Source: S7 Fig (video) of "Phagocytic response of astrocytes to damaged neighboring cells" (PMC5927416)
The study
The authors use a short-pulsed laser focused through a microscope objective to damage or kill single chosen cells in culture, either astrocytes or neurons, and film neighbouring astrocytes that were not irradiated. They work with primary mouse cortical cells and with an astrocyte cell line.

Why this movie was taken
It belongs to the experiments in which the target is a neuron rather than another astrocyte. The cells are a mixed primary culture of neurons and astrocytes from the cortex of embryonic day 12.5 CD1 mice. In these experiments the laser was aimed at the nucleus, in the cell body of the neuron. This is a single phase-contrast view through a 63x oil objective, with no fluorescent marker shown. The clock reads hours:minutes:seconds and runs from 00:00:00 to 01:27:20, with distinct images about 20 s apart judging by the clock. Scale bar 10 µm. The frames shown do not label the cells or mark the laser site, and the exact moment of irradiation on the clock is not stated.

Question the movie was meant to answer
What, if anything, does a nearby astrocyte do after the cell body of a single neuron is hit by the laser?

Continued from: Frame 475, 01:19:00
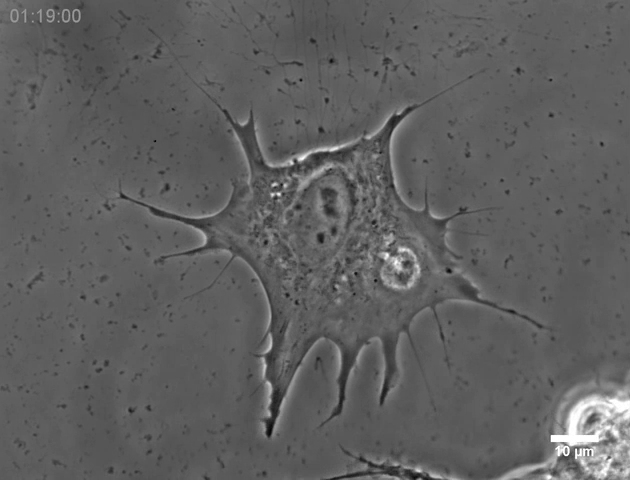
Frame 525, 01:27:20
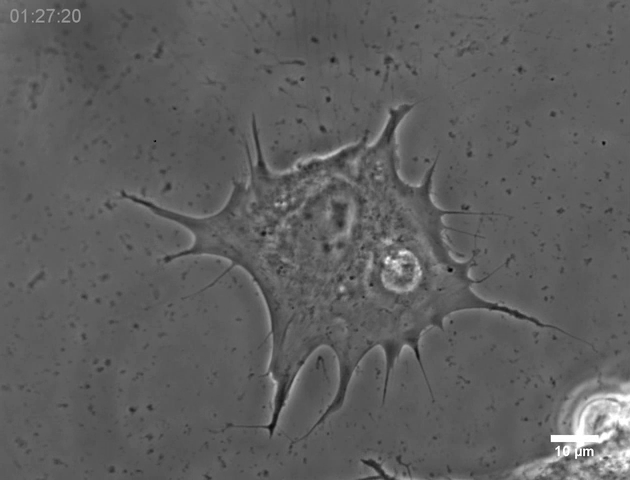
The astrocyte is settling around the corpse and bringing its nucleus closer. The nucleus advances steadily, about 3 µm in all, while the corpse stays put, so the body now moves to the load rather than hauling it in. Rear corner projections narrow and shorten and their long fibres mostly disappear, while thin cytoplasm fills the bays flanking the corpse by roughly 3–5 µm, swallowing one fine spike by 01:26:00. Rear release with actin-driven front spreading still fits.

The process beyond the corpse draws out a thread about 10 µm farther, but a lower process lengthens too and the foot sprouts a side spike, so exploration continues elsewhere.

The corpse looks rounder and more evenly rimmed, with a pale arc on its nuclear side. This could mark a phagocytic vacuole or membrane fold, but refocusing affects such detail. By the end, the astrocyte has reached, pulled and surrounded the dead neuron; internalisation is likely but unproven, digestion is not shown, and one cell without an uninjured control cannot establish attraction.

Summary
An adherent astrocyte moves by balancing actin-driven protrusion, adhesion and, probably, myosin contraction; here that machinery ends up gathering in a dead neighbour. Until about 00:06:40 the neuron is alive, reaches the astrocyte with a forked growth cone and pulls its soma closer. Between 00:06:40 and 00:06:50 its soma collapses, almost certainly the laser hit, and its neurite breaks. The neurite stump fades by 00:13:40, leaving a rounded corpse.

The astrocyte first contracts on several sides (to 00:17:00), then widens its process on the neuron's side (00:18:40–00:27:20) and spreads more generally (to 00:38:20). A fine thread apparently touches the corpse's border by 00:27:50 but has parted by about 00:33:30. Strands from the same corner attach again from about 00:44:20, thicken into arms by 00:51:00 and merge into lamella. The rear releases, the nucleus follows, and the corpse is hauled inward, fastest from about 00:58:20 to 01:00:00. Membrane encloses it in outline by 01:05:00. By 01:27:20 it lies near the nucleus, probably internalised, with no visible digestion.

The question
The movie answers this partly. It clearly shows what this astrocyte did: a thread apparently touched the dead neuron about 21 minutes after the hit, lasting strands followed at about 38 minutes, and the cell then migrated toward it, pulled it in and surrounded it. Compare 00:17:00, with a clear gap, with 00:59:40, with the corpse at the margin, and 01:27:20, with the corpse well inside the outline. Engulfment is likely, but phase contrast cannot exclude a corpse lying above or below a thin sheet. The lack of digestion is no argument against uptake: in scratch-injured cultures astrocytes store engulfed cells for days rather than degrade them (PMC3312890).

Whether injury caused the approach is less clear. The astrocyte was motile beforehand, the living neuron had already touched it, and protrusions also grew elsewhere. One cell without an uninjured control cannot establish attraction.

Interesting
First, the astrocyte contracts before it spreads and reaches. An early death signal such as ATP might drive contraction, with later cues promoting protrusion. Confidence is low, given its earlier spontaneous retractions. Calcium and myosin reporters, ATP-receptor block and sham irradiation would test this.

Second, the corpse is hauled about 2 µm per 20 s around 00:59:20–00:59:40 while the nucleus stays put, and its outer wedge does not follow. This suggests local actomyosin traction through corpse adhesions before wrapping; astrocytes in other cultures also grip corpses with their processes and drag them to the cell body (PMC3312890). Confidence is fairly high for pulling and moderate for the mechanism. Test with labelled actin and membrane, myosin inhibition, blocked phosphatidylserine recognition and traction measurements.

Third, a ring closes at about 01:06:50–01:07:40, some 15 µm from the corpse, and vesicles appear. It resembles a circular dorsal ruffle taking in fluid, perhaps linked to corpse handling; near other laser-killed cells, concentric calcium waves in astrocytes progress to vesicle formation (PMC7481337). Confidence is moderate for the ruffle, low for the link. Fluorescent dextran with an actin reporter, comparing cells with and without corpses, would test both.

